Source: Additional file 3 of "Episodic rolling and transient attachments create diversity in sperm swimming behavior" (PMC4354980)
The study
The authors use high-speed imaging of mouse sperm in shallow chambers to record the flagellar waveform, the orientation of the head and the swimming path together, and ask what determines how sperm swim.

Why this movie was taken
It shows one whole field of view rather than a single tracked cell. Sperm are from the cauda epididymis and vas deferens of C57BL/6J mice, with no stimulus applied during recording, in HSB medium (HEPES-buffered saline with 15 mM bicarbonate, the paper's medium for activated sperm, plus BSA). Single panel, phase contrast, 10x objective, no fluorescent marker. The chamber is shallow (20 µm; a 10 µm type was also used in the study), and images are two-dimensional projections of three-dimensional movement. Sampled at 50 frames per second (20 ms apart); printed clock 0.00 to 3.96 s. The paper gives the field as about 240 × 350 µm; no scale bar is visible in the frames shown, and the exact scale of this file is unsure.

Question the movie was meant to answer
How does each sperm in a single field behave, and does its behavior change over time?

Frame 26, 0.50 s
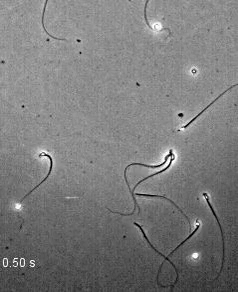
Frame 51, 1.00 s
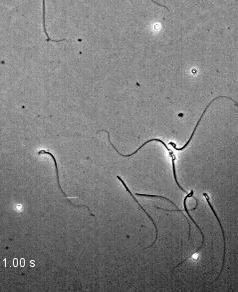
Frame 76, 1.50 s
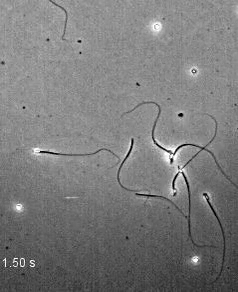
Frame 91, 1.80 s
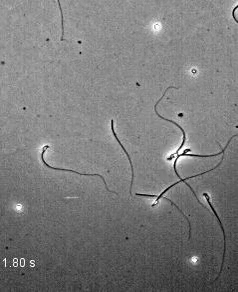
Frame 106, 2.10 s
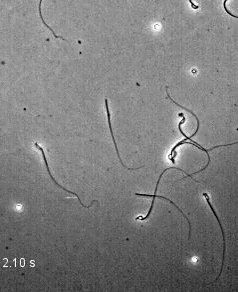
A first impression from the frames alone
Joined sperm counter-rotate about one hub by most of a turn without reversing. Seen: the flagellum carrying the swelling points lower-left, then left (1.0 s), up (1.5 s), right (about 2.1-2.5 s) and down (3.4-3.96 s). Its partner goes from down to right to up in the opposite sense. They pass each other near 2.4 s without tangling and keep their own senses. The dark head ends also change direction with the flagella, from away to the upper right early on to lower-left by 2.0-2.5 s, while the hub stays put. Established: circling sense depends on which cheek faces the surface. Inference: this looks like a rotary joint at a small anchor, with the two heads probably presenting opposite cheeks. Neither reverses, unlike the single tethered cell, so joining may block rolling. Asymmetric waveforms of opposite sign are the alternative.

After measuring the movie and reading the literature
Two joined sperm spin in opposite directions
In one pair of mouse sperm stuck together at their heads, the two cells swung around the same spot in opposite directions for four seconds, probably because opposite sides of their flat heads face the glass.

Mouse sperm have flat, hooked heads, so one can see which cheek faces the glass. The source paper shows that a single tethered sperm spins one way on its right cheek and the other way on its left. The question was whether two sperm joined at the head turn oppositely about one point. There is one such pair, so nothing here generalises beyond it.

What is seen. Only one of the two carries a droplet on its midpiece, so identity can be followed. Around the hub the two tails form bands of opposite slope. Over 3.2 s the droplet sperm turned about 309 degrees clockwise, advancing in 8 of 8 steps between windows. Its partner turned about 201 degrees counterclockwise, advancing in 7 of 8, with a near-stall around frames 85-140. "Without reversing" is therefore secure only for the droplet cell. The droplet tail passes from above its partner to below in frames 111-123. The hub drifted about 4 pixels in a steady field, even when both tails pushed the same way, so I infer an anchor.

What is inferred. The cause was not tested directly: the hooks overlap and the pair was never separated. I used single cells as a key. In 2 of 2 tethered cells, the hook lies right of the forward axis during clockwise spin and left during counterclockwise spin, and both change together. Sperm f, in the same field, shows a bright edge-on head at frame 76, then the opposite hook side and spin. For the pair, opposite cheeks predict both hooks on one side when the tails are antiparallel. Late in the movie the visible tip lies on the predicted side in 20 of 20 such frames. Early on the test fails to decide: 8 of 17 in frames 39-60, where a third sperm intrudes, and 15 of 18 in frames 61-80. The tip could also be one hook rather than two. I put opposite cheeks at about 75%; opposite beat asymmetry, or one cell turning the other, remain possible.

The suggestion that joining blocks rolling is also made by the authors, but surface tethering alone prevents rolling too, so this movie cannot decide.

The paper labels this pair a spinning tethered duo (Fig 5F) without giving opposite senses, angles or cheeks. I found no paper describing this for a sperm pair, though searches covered only open titles and abstracts. The opposite spin follows from the published single-cell rule, so this is a neat new case seen once. The less expected part is that the bond between heads allows a swivel.

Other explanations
1. Same cheek, beats of opposite asymmetry (about 12%). For: hooks overlap, early hook test inconclusive (8 of 17). Against: tip one-sided in 20 of 20 antiparallel frames; the paper reports the cheek rule without exception in more than 50 free-swimming cells.
2. Mechanical coupling, one cell turning the other (about 10%). For: rates differ (about 97 against 63 deg/s) and N stalls. Against: both tails beat actively and the hub is held. Not tested by separation.
3. Identity swap or bounce at the crossing (about 1%). Against: the droplet tail emerges on the far side.
4. Stage drift, splice or projection (about 1%). Against; continuous bands, a check.
5. One head with two tails (under 1%). Against: two head outlines.

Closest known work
Nearest: PMC4354980 (source, opened in full). Same: this very pair is called a spinning duo, and the cheek rule predicts opposite spins for opposite cheeks. New: that this pair's members do spin oppositely and pass each other.
PMC6023239 (opened, passages): a left-cheek mouse sperm circles clockwise; sperm tethered at the head pivot. No passage on a pair found.
PMC1764683 (opened, passages): mouse and rat sperm groups attach at the lower ventral hook; no counter-rotation in passages read.
PMC5680276 (opened, passages): single tethered human sperm rotate because of beat asymmetry; no pairs in passages read.
PMC4123693, PMC8471468, PMC7463926 (abstract openings only): Peromyscus aggregates swimming against one another, hook morphology, bovine head-to-head agglutination.

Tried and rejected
A single global harmonic fit failed for N around frames 75-125 by locking on to other cells; replaced by windowed fits, of which only window means are used. Beat frequency and beat phase between partners dropped as unstable at 50 fps. Automatic hook-tip side is not relied on for frames 39-60 (8 of 17 as predicted). The full late-frame count (38 of 38) was narrowed to antiparallel tails (20 of 20), because a V of tails puts the tip on the outer side anyway. Eight literature searches found no counter-rotating sperm pair.

